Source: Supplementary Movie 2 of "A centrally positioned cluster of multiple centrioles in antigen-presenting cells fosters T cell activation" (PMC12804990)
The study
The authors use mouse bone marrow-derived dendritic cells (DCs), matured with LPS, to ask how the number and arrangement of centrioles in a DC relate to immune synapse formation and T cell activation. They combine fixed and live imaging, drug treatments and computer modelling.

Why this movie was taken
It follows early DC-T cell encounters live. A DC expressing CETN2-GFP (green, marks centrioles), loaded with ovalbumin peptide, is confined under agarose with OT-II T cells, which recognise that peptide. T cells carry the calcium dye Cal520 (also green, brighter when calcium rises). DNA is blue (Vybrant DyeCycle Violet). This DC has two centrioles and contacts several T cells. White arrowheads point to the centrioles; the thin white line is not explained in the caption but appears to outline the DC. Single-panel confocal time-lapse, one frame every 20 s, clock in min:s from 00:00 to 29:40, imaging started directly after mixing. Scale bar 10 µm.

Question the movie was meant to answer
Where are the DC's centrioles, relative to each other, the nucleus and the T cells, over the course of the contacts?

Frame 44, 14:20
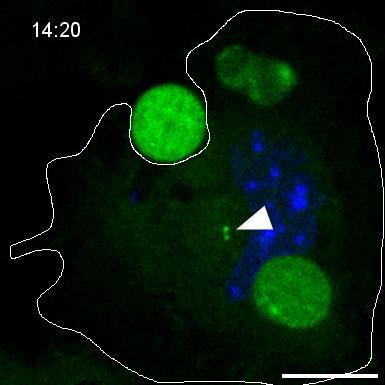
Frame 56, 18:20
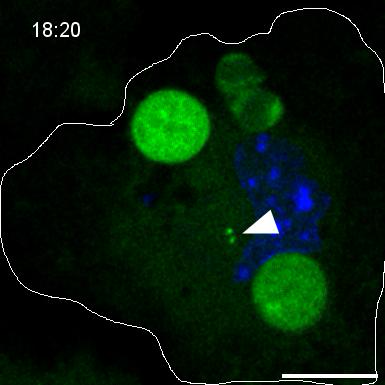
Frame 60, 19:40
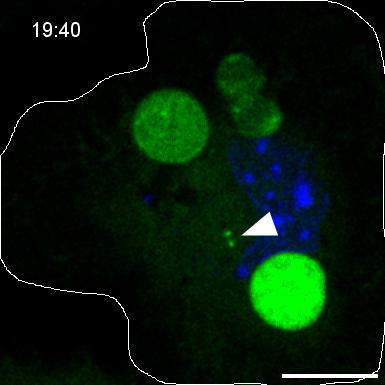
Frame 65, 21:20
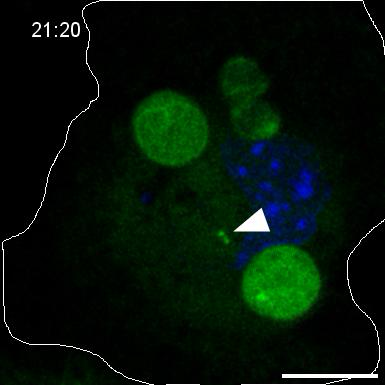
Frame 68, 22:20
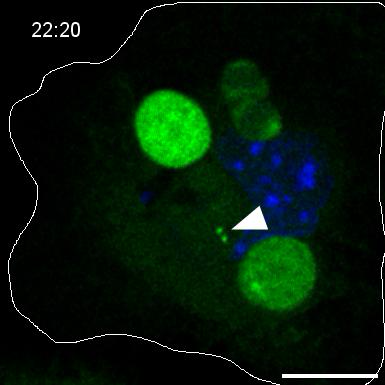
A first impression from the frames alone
The dim pair looks increasingly hollow and deeply placed, so it may be internalised cell material or a dying cell. Frames: each member is only about half the diameter of the other T cells. The pair enters the traced outline, comes to abut the DC nucleus and, most clearly from about 23:40, shows dark round cores with brighter rims and local patches. The other T cells are filled throughout by Cal520. It makes one roughly three-minute calcium rise and never another. Inference: candidates are a constricted lymphocyte wrapped by the DC, a doublet seen off-centre, or apoptotic fragments being engulfed. Established: mature DCs are usually less phagocytic than immature ones, so uptake would be notable. The single rise shows that the membrane could still hold a calcium gradient then, but not that the cell stayed healthy.

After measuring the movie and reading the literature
A dumbbell lymphocyte, not clearly swallowed or dying
In this one movie, a dim two-lobed object already had dark centres before the dendritic cell spread around it, both lobes gave one joint calcium signal, and its later hollowing and inclusion in the outline also happened to both intact T cells beside it, so there is no good evidence that it was swallowed or dying, although neither could be tested.

What cannot be tested comes first. This is one object in one movie, with no z-stack, DC membrane label, T cell nuclear label or death marker. Enclosure, core identity and viability stay open.

The first reader saw a dim pair enter the DC outline, reach the nucleus and become hollow, and suggested swallowed material or a dying cell. The object is real. Its lobes are about 4.5 µm wide, against about 8 µm for the intact T cells. It enters the outline near frame 44, and faint DC signal does extend beyond it.

The features used to argue for uptake are not specific. The lobes and dark cores are there in frames 1-12, before entry. Core-to-bridge ratio is 0.61 in frames 1-24, 0.60 in frames 38-70 and 0.49 in frames 71-90, so a real but late fall. Both intact T cells, 2 of 2, darken over the same period at matched brightness: 0.51 to 0.41 and 0.65 to 0.53. Both also lie inside the outline, the lower from the start and the upper from about frame 51. In Movie 3, DC arms wrap one T cell and let go again. A thin DC sheet spreading around T cells under agarose explains the inclusion; that is inference.

The most informative measurement is calcium. Both cores brighten more than two-fold in frames 25-34, starting in the same 20 s step. Step changes correlate at 0.97 in the event and 0.86 overall, with the peak at zero lag, against about zero with either neighbour. DC cytosol does not rise. The cores are therefore dye-containing and responsive, which is not expected of dead fragments. The simplest inference is one constricted lymphocyte with a lobed nucleus.

Several measurements go against that reading. Outside this single event the lobes correlate at only 0.31, so two coupled cells remain possible. The pair is hollower than its neighbours from the start, smaller, dimmer and without another sustained rise, so an unhealthy cell is possible. DC GFP barely bleached, so bleaching is not a shown cause of the late darkening. Blue signal over the lobes was inconclusive.

The paper prints this pair in Supplementary Fig. 7a without a label or comment; Figs 3 and 5 show fixed cells, and the passages read do not discuss it. The nearest known result is that T cell shape on DCs goes with calcium strength; live T cell engulfment is known in hepatocytes and viable neutrophil uptake in DCs. I score this as an ordinary, unresolved single case.

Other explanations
1. Dying or apoptotic cell being engulfed, about 18%. For: small, dim, lobed, patchy, hollower than 2 of 2 neighbours from frame 1, silent after frame 35. Against: lobed shape from the first frame, joint reversible calcium rise, no further fragmentation, darkening shared by 2 of 2 intact T cells. Death marker: none.
2. Live cell truly enclosed in the DC (cell-in-cell), about 10%. For: DC signal all round in projection, contact with and apparent denting of the nucleus. Against: one plane only; 2 of 2 other T cells give the same projection; wrapping reverses in Movie 3 (1 T cell). Denting can come from outside pressure in a confined gap. Membrane and z test: none.
3. Debris or another leukocyte, about 5%. Against: same dye and a fast calcium rise while touching the DC. Identity is not shown.
4. Artefact of the object itself, about 2%. Part of the late contrast loss may be focus or dye change.
Doublet or off-centre section is kept within the preferred reading and was not separable.

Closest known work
Nearest: PMC4549951 (passages opened). CD4 T cells on DCs take different shapes; round-flattened cells have strong sustained calcium, mobile elongated-flattened cells limited calcium. Same: an odd shape with a limited calcium response on a DC. Differs: no dark-cored dumbbell and no inclusion in the DC outline in the passages read. What is left as new is one unlabelled example, with no shown mechanism.
PMC7057271 (passages opened): hepatocytes engulf live CD4 T cells. Differs: hepatocyte host, enclosure reported.
PMC3243708 (passages opened): DCs internalise viable and UV-killed neutrophils. Differs: neutrophils, DC membrane label shows enclosure.
PMC3640963 (passages opened): mature DC-CD4 T cell conjugates need ICAM-1/LFA-1, not antigen; passages gave nothing on wrapping.
PMC12804990: source, passages opened.
PMC7417170, PMC6682365, PMC3777879: search openings only.

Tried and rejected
Fixed-threshold segmentation of the pair fails after about frame 66 and merges with the upper T cell late, so late sizes are not quoted; cores were followed from hand landmarks with local refinement. Blue as a test that cores are nuclei: inconclusive. Core blue goes from about 2 to 4 in A and up to 10 in B, against about 3 in an intact T cell, inseparable from codec noise and DC nuclear blur. Nuclear solidity: disturbed by arrowhead and lower T cell. Global gain change: rejected. Field-wide bleaching: not supported by DC GFP. Core/patch during the rise: patch saturated, not used. Unmatched hollowness comparison is confounded by calcium level and was replaced by matched brightness. Late corner signal rises 0 to 15; a check shows another cell entering there.

